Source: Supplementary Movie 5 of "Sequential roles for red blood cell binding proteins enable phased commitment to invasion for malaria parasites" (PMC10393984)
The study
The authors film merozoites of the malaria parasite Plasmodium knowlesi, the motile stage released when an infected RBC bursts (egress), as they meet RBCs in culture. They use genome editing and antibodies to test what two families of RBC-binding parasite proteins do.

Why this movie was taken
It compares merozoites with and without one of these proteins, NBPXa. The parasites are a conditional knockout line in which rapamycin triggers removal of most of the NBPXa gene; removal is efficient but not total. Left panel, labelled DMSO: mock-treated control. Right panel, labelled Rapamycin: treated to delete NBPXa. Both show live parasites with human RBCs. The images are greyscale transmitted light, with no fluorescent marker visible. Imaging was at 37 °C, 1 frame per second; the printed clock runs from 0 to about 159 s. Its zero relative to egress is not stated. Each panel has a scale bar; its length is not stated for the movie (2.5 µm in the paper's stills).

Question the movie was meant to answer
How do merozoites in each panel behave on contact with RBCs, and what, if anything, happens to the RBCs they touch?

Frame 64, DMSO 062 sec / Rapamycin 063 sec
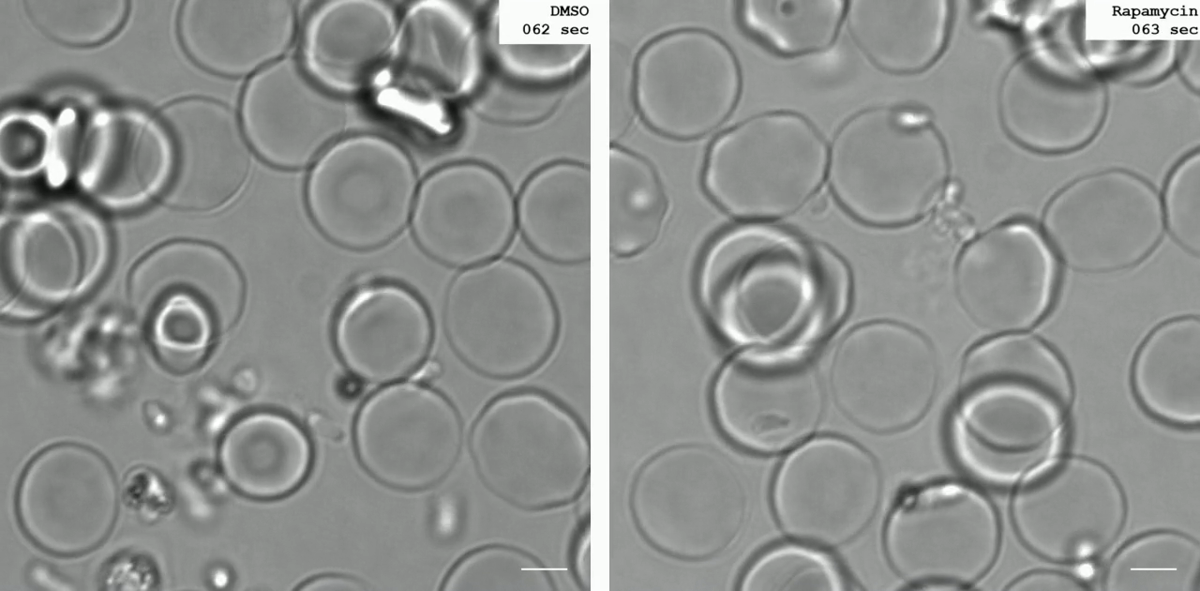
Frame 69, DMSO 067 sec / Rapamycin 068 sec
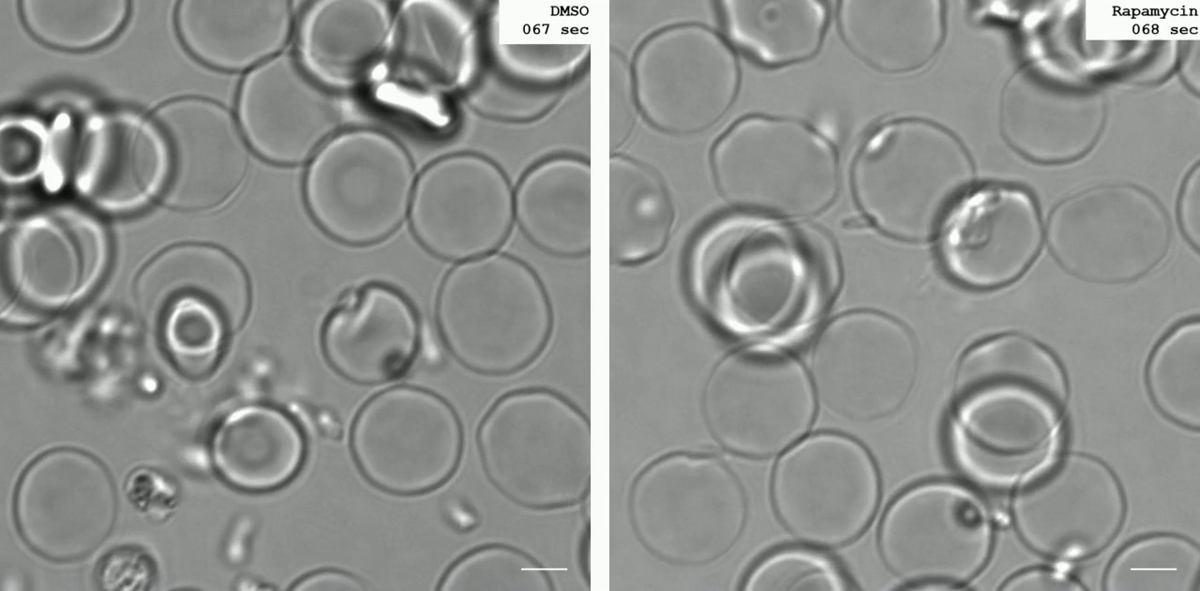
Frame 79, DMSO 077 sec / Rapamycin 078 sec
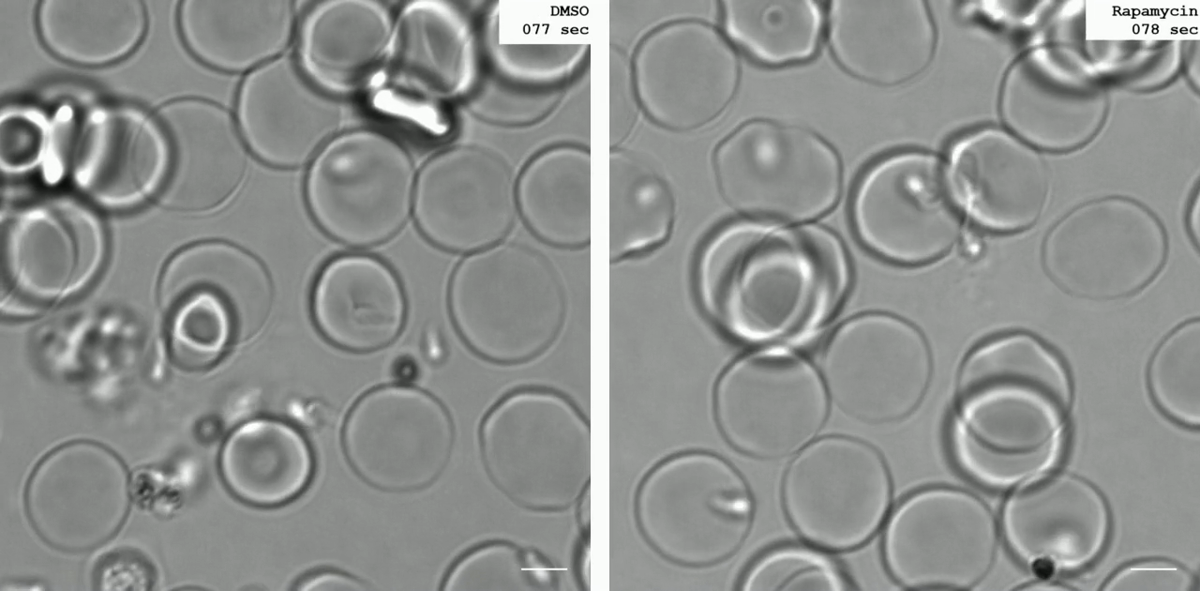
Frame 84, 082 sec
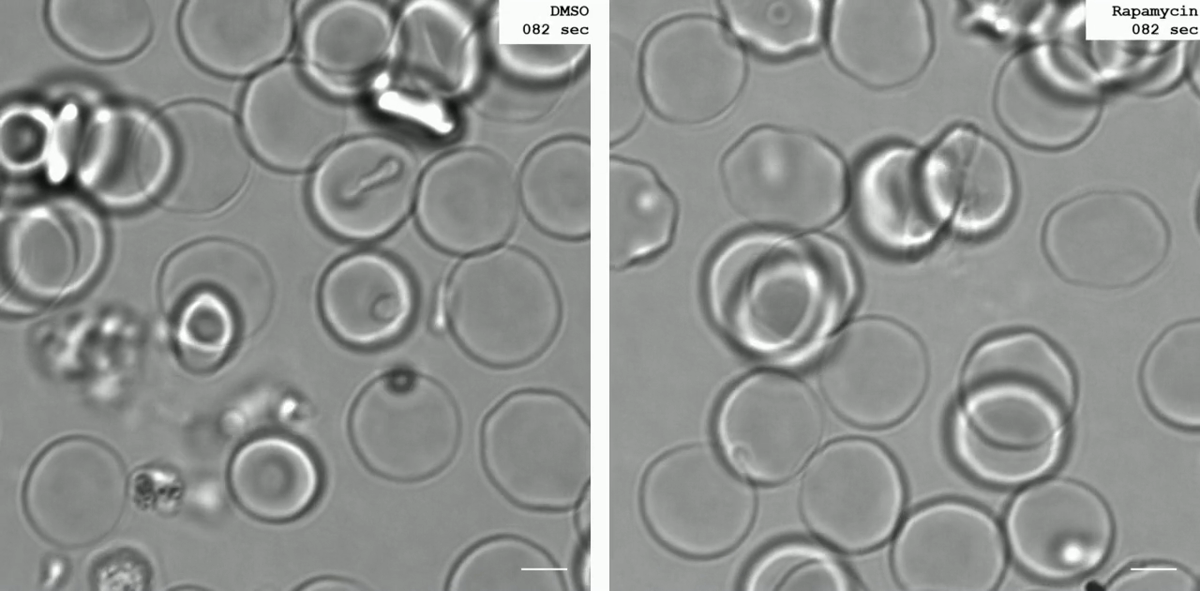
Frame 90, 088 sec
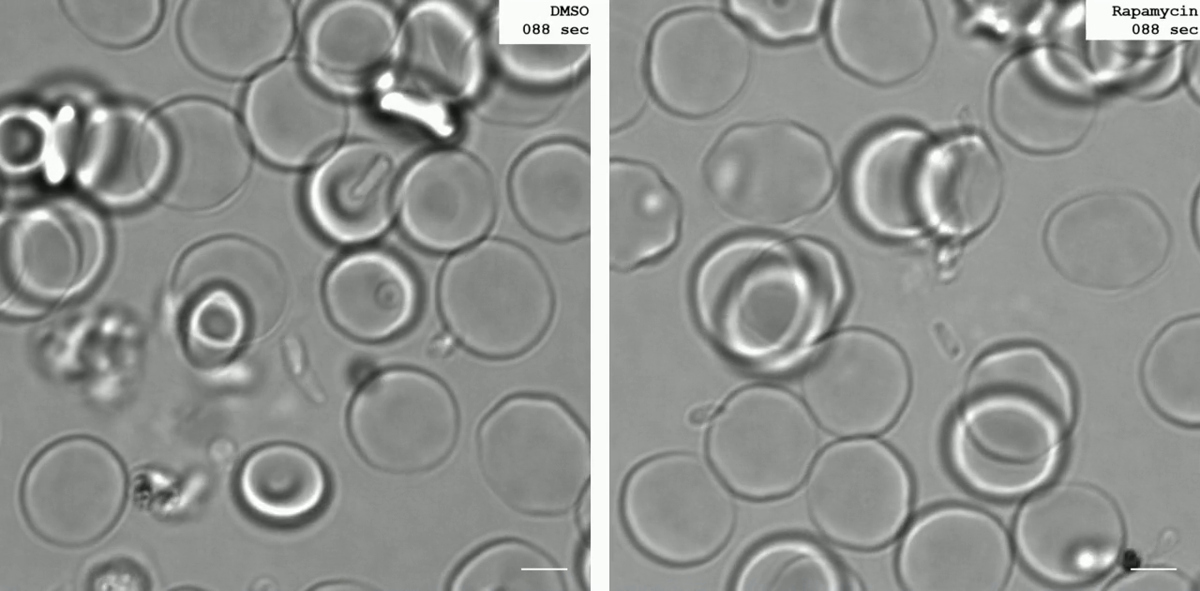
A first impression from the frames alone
A joined group of treated merozoites may pull one whole red cell against another and dock the two. Seen: at 63 s the angular cell lies apart from the disc up and to its left. A cluster of slender bodies bridges the gap, then moves onto the angular cell (67-68 s). By 72-76 s the angular cell has moved more than a radius toward the disc, while the stacked cells below barely move. The two cells then overlap and stay together to the end. Inference: parasites gripping both membranes, or still joined to each other, could act as a winch that carries and cross-links hosts. That needs strong traction in parasites that should lack NBPXa, so traction on a whole cell and folding of its membrane may be separable. It also offers a mechanical reason why only this treated pair distorts strongly: several motors and two coupled hosts. Drift followed by ordinary red cell stacking is the main alternative.

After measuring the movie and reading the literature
Clumped malaria parasites may haul two red cells together
In one event, a small clump of malaria parasites touching two red blood cells seems to pull one cell onto the other within three seconds; a partly similar event with untreated parasites suggests this is not peculiar to the knockout, and the cause of the pull is untested.

What is missing comes first. There is one event, in one treated panel. No motor inhibitor was used, the clump was not typed for NBPXa, no second NBPXa-deleted movie was found, and I did not count clump contacts that fail to join cells.

Merozoites usually scatter after egress, but here a few rapamycin-treated ones stay together. From about 30 s the clump, some three to five bodies, works along the lower edge of a disc-shaped red cell. The disc drifts down with it until, around frames 58-62, the clump also touches the angular cell. Nothing sudden follows at once: until frame 65 the angular cell even moves slightly away, while the disc keeps approaching.

Then, between frames 66 and 67, the angular cell leaves the stacked cells and moves 28 px in one second towards the clump. The distance between the two centres falls from 155 to 96 px in three seconds, about one cell radius. Ten neighbours, over 650 one-second steps, never moved more than 13 px, so drift of the field does not explain the jump. By eye the clump stays at the disc edge while the angular cell slides beneath it. After that the distance stays near 90 px for about ten seconds while the cell slides upward round the disc, some of it shared with the disc and the stack. So only the first three seconds look like pulling. The pair then remains overlapped, which ordinary stacking could also do.

In the IgG panel of movie 6 a clump around a dark residual body, on one red cell, is followed by approach of a second. By hand reading that disc moves about 50 px in three seconds, but its partner moves about 25 px the same way, and their rims were nearly touching before. It is a partial repeat, and one with NBPXa present. Look-alikes with anti-DARC and DMSO were not measured.

Bridging by a clump is the best explanation. Whether gliding motors pull, or sticky contact and release from the stack suffice, is open. Merozoites are known to bridge two red cells when placed there by optical tweezers, and a departing Babesia merozoite pulls red cell membrane. Spontaneous approach of a whole cell I did not find described. The source paper does not mention it in what I read, and Fig. 3a shows another, single merozoite from this movie.

If the clump was NBPXa-null, as 93.5% of treated parasites were, and if its motors did the work, traction would survive without the protein needed for strong wrapping. That fits the published finding that gliding persists, but this one event cannot establish it.

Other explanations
1. Drift or flow then ordinary stacking, about 10%. For: the disc was already approaching; parasite-free stacks exist; some upward motion is shared. Against: 28 px in 1 s versus a 12.7 px neighbour maximum. Stacking may well explain why the pair stays together.
2. Red cell to red cell adhesion or recoil from the stack, about 20%. For: overlap follows within 1-2 s; the cell had been pressed against the stack and leaves it abruptly; in movie 6 rims nearly touched first. Against: at f66 the two rims are still separated and only the clump spans the gap.
3. Passive sticky bridge without a motor, about 25% (inside the 70% for bridging). For: P. falciparum merozoites join two red cells with 24-36 pN, and disrupting GAP45, part of the motor complex, did not significantly lower detachment force. Against: apparent sliding of the cell under the clump; passive wetting could also look like this.
4. Clump that escaped deletion, about 10%, independent of the above. For: 22/342 treated cells HA positive; 2 invasions from 20 Rap schizonts attributed to intact NBPXa; this pair is distorted more than most in the panel. Against: base rate, no invasion seen.
5. Film artefact, under 2%.

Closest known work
Nearest: PMC11449297 (opened, passages). P. falciparum merozoites placed by optical tweezers between two red cells attach to both as a red cell-merozoite-red cell chain (24-36 pN). Same: a parasite bridges two hosts. Differs: imposed by traps, single merozoites. Left as new: spontaneous approach of a whole cell after a clump bridges the gap, 1 event.
PMC3323635 (opened, passages): Babesia bovis merozoites glide up to 1.2 µm/s and pull red cell membrane on leaving. Differs: membrane only, one host, other genus.
PMC13212327 (opened, passages): review; gliding is motor driven and conserved (citing Yahata 2021), strong deformation needs EBA/Rh ligands. Already separates gliding from strong deformation; two-cell docking not in the passages read.
PMC10393984 (source, opened). Yahata 2021 was not found by search and not read.

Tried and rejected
Circle tracking of the angular cell after f66 and the movie 6 disc after f49 failed (poor fit scores); replaced by seeded contours and grid reading. Common drift rejected for the fast step. Splicing or repeated frames not supported. The 84 px displacement as a measure of pull: dropped, since after f69 the centre distance hardly changes; 59 px of closing in 3 s is used. Movie 6 as a clear repeat: downgraded to partial because its partner cell moves too. The reader's idea that several motors and coupled hosts explain this pair's strong distortion: not testable here.

